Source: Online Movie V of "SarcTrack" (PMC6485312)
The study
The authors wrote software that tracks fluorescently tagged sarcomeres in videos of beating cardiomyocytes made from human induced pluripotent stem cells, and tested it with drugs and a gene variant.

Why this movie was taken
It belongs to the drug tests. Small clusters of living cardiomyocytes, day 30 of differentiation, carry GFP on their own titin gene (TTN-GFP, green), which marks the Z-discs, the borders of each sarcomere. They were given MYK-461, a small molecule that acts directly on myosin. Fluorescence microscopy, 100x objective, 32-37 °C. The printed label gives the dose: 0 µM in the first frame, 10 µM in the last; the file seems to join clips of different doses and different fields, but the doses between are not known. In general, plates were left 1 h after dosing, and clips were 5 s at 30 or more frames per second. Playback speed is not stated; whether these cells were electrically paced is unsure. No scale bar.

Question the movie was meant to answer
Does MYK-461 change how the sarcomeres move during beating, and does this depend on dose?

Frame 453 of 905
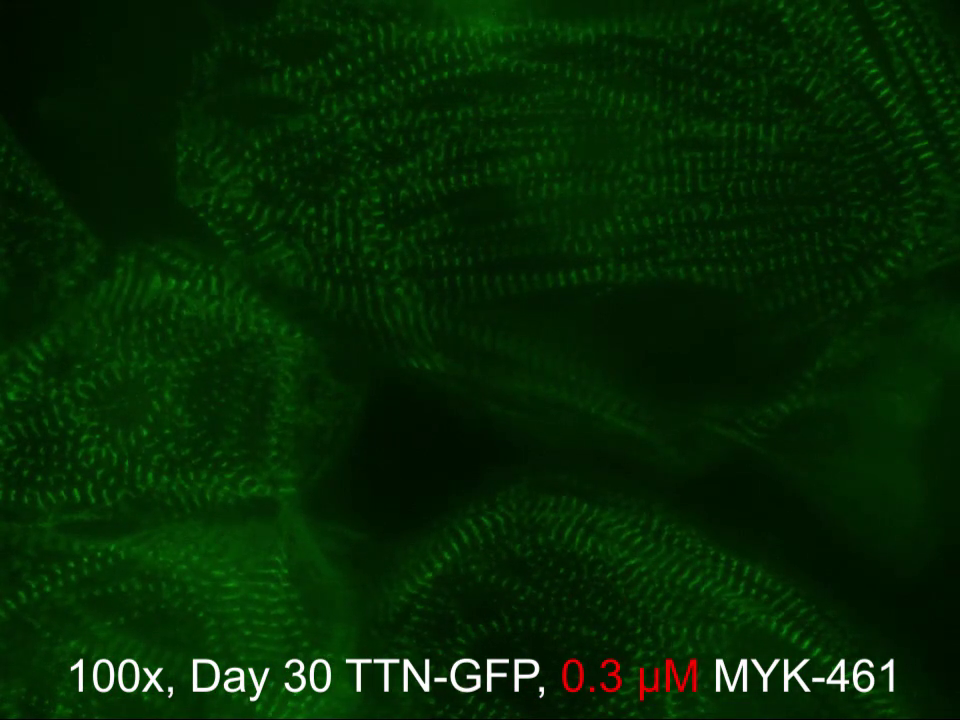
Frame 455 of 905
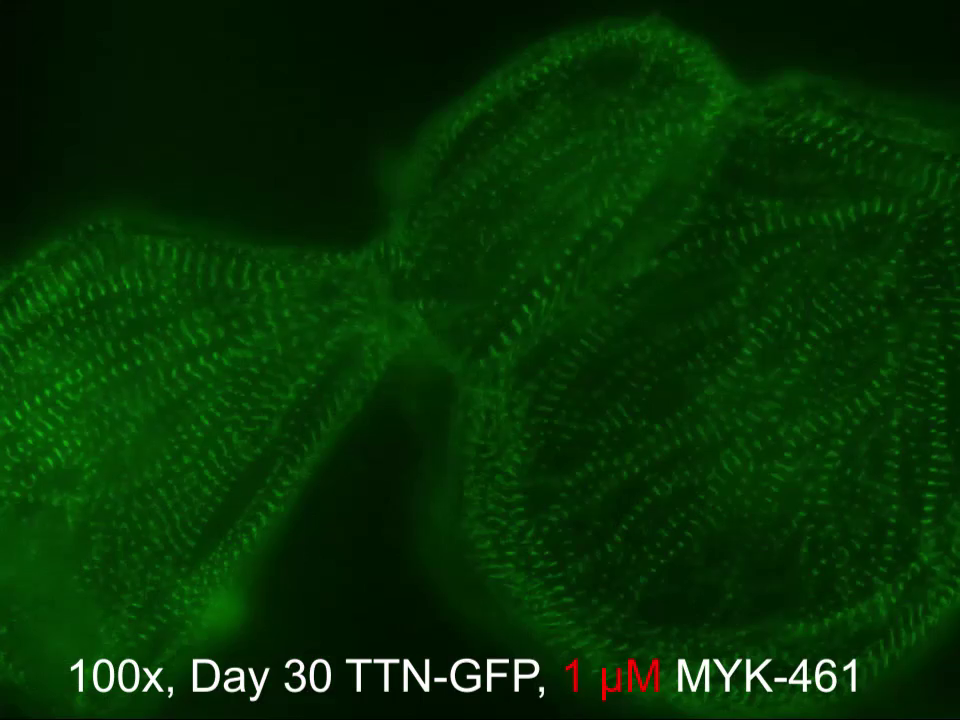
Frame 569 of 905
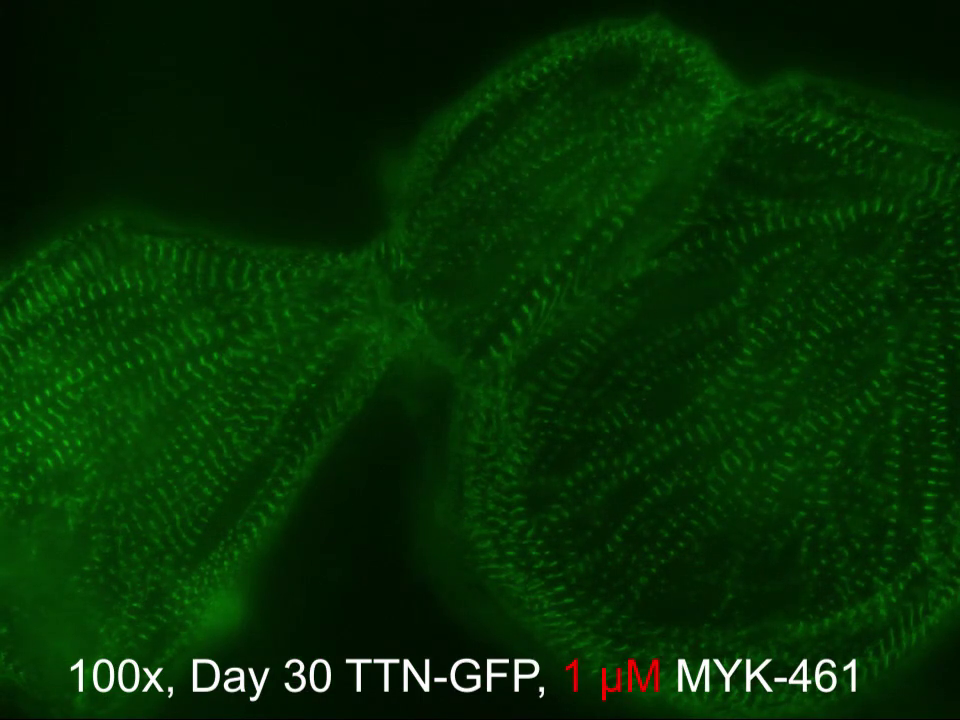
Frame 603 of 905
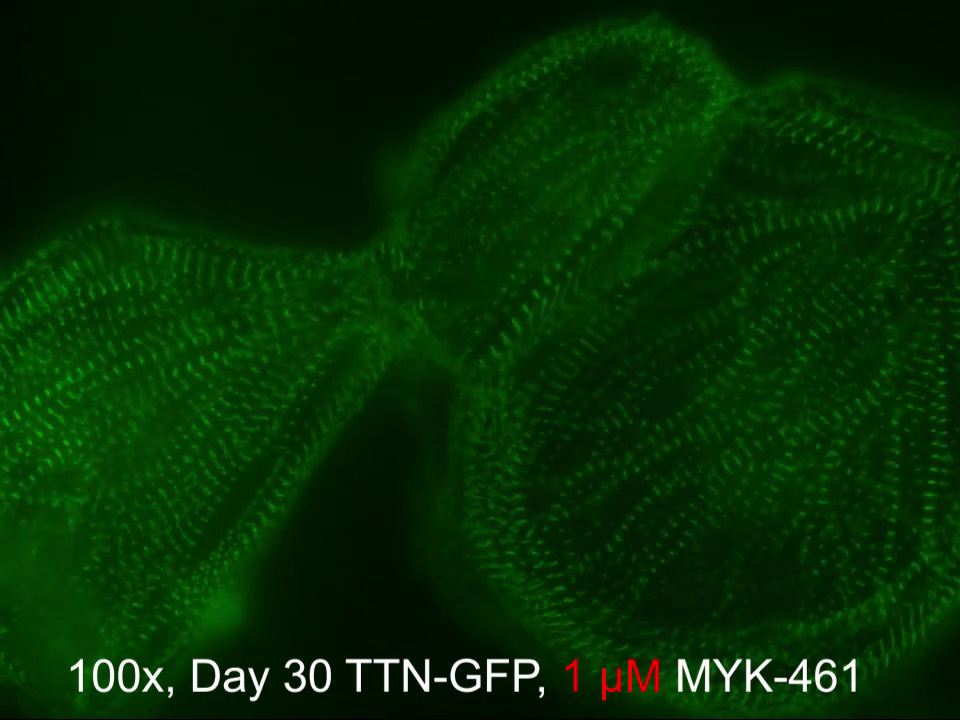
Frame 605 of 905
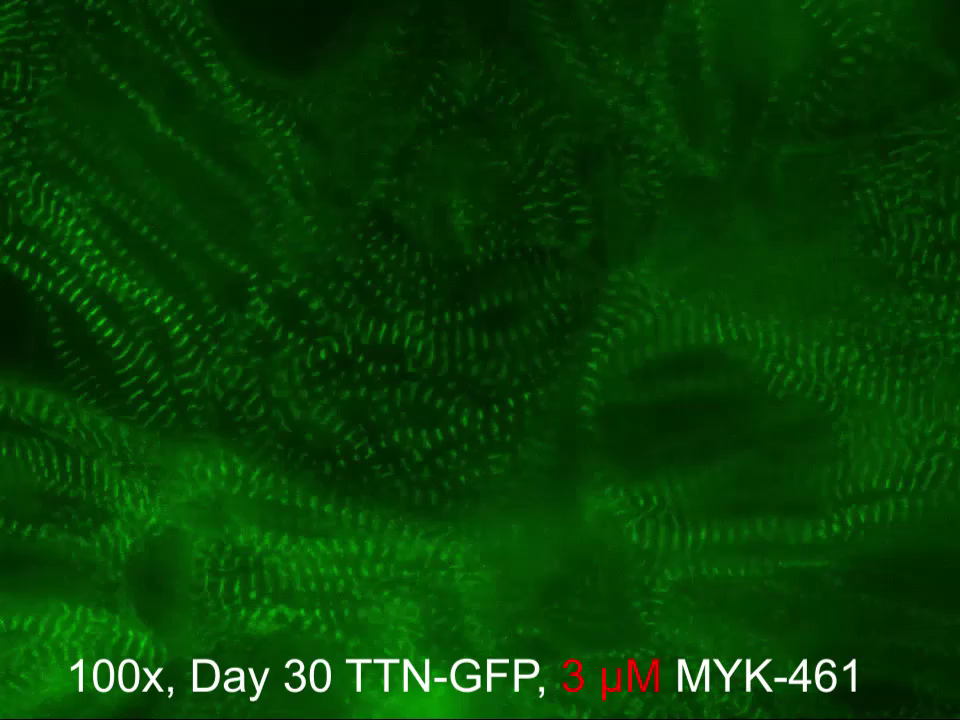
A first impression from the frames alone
A twitch crosses one cell in an ordered sequence with a delay of about 8 frames. Seen in the frames, as measured in the notes: in all three twitches (peaks near 463, 523 and 581) the broad end moves first, and the myofibrils near the contact are pulled back about 8 frames later. If the clip plays at real time and 30 frames per second, that is about a quarter of a second within a single cell. Established: an action potential crosses one cardiomyocyte in far less time, while propagating calcium waves and local calcium release in cells lacking T-tubules are much slower. Inference: the delay may show a slow calcium front or uneven coupling of excitation to release, exposed because the weakened motor no longer blurs it. Passive slack being taken up, or two regions with different contraction times, could also give this order.

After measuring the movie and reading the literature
Two zones of one cell shorten in turn
In one heart cell given a myosin inhibitor, one zone shortens and recovers while another zone shortens about a quarter of a second later, in all three beats seen (two of them complete); the two zones start as blocks rather than in a steady sweep, and early and late zones are also found in untreated cells.

What is missing comes first: calcium and force were not imaged, so the cause of the delay is untested, and the clean two-phase pattern rests on one cell with two complete twitches and one cut off.

The delay itself is real. The first reader saw the broad end of a tapered cell at 1 µM MYK-461 move about eight frames before the tip, and patch tracking confirms this. Local strain along the fibres, which separates shortening from being pulled, shows the same. The broad end shortens by 1.6-2.8%, peaking at frames 455, 515 and 573; the tip side shortens by 2.7-3.2%, peaking at 463, 523 and 581. The fibres between are stretched in the early phase. Rest noise is below 0.1%.

It does not cross the cell as an orderly sweep. Peaks gather at two times with few between. Onset is flat inside each zone, with intervals including zero, although they are wide in the late zone. A synthetic wave with the same delay, tracked the same way, gave a clear slope of 3-4 frames per 100 pixels. A neighbouring cell also has a small early zone and later flanks.

Early and late zones do not need the drug. They occur in nine of nine clips timed, including four untreated clips from other movies, and the late group stays later in a held-out beat. Two of these clips look nearly continuous rather than two-block. One result goes partly the reader's way: at 1 and 3 µM, 90% and 80% of early sites are half-recovered when the late zone peaks, against 47-62% in the other seven clips. The drug may separate the phases, but with one field per dose this cannot be told from field differences.

The most likely explanation is mechanical: blocks in series with different contraction times pull on each other. The late zone is slightly pre-stretched, as expected. Against it, the onset gap is large and only a third of early sites are stretched beyond rest. A discrete zone of late calcium release remains possible; a continuous front is unlikely.

The source paper notes unsynchronised sarcomeres, but the figures opened (1, 2, 5, 6 and Online IX) show amplitudes, durations and rates, not timing by place. The nearest paper describes sarcomere tug-of-war in hiPSC-cardiomyocytes, mostly random between beats; another reports asynchronous sarcomeres with synchronous local calcium. What remains new is modest: large zones that keep their order over the few beats filmed.

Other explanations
1. Discrete late-activated compartment (patchy calcium release, no travelling front): about 22%. Fits the plateaus, the onset gap and the weak over-stretch. Against: only indirect (calcium synchrony in another preparation). Not excluded; needs calcium imaging.
2. Slow continuous calcium front: about 5%. For: overall speed would be about 100 µm/s, plausible for a calcium wave (inference). Against: no in-zone gradient where a synthetic wave was recovered; early zones in 2 cells fire nearly together. A wave with pauses is not excluded.
3. Broad end belongs to, or is driven by, a neighbour: about 5%. Fibres look continuous, shortening is inside the frame, but the cell's left edge is out of view.
4. Displacement lag or slack alone, or tracking/drift/codec artefact: about 3% together. Local strain is out of phase, rest noise is small and synthetic inputs are recovered.
5. Drug unmasks the pattern: the existence of zones does not need the drug (4 untreated clips from other movies, and 0 µM). But a weaker form is NOT excluded: the phases are better separated at 1 and 3 µM (90% and 80% of early sites half-recovered at the late peak) than in the 5 undrugged clips (51-62%) or at 0.1-0.3 µM (47-62%). One field per dose and different thresholds at 3 µM, so field and dose cannot be told apart.

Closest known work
Nearest: PMC13574337 (opened by passages), Haertter, eLife: hiPSC-CM sarcomeres in a tug-of-war. Same cell type and proposed mechanism; there it is single sarcomeres on patterned gels, largely random from beat to beat. PMC11327019 (opened by passages), Kobirumaki-Shimozawa 2024: sarcomeres out of step, some stretched by neighbours, local calcium synchronous in neonatal rat cells; contribution varies between beats. PMC8523047 (opened by passages), Sarc-Graph: low synchrony in an hiPSC-CM, reuses SarcTrack movies; no two-zone timing in passages read. PMC10355805 (Li 2023) could not be opened. Left as new: large zones keeping the same early/late order over the 2-3 beats available; the sharp two-phase form rests on 1 cell.

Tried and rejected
First tracker had a sign error, corrected in a check. Displacement lag rejected by local strain. Continuous wave rejected by slopes against a synthetic wave; the synthetic fast-wave run gave almost no strain and is uninformative. 'The drug is needed' rejected by untreated clips; 'the drug has no influence on separation', implied in my first draft, also withdrawn. The two-group split in a check always yields two groups, so it does not by itself prove two populations; the held-out beat tests only that order repeats. Sites overlap (20-px grid, wider windows), so site counts are not independent. Parts of movies II and III were not tracked within the time limit.

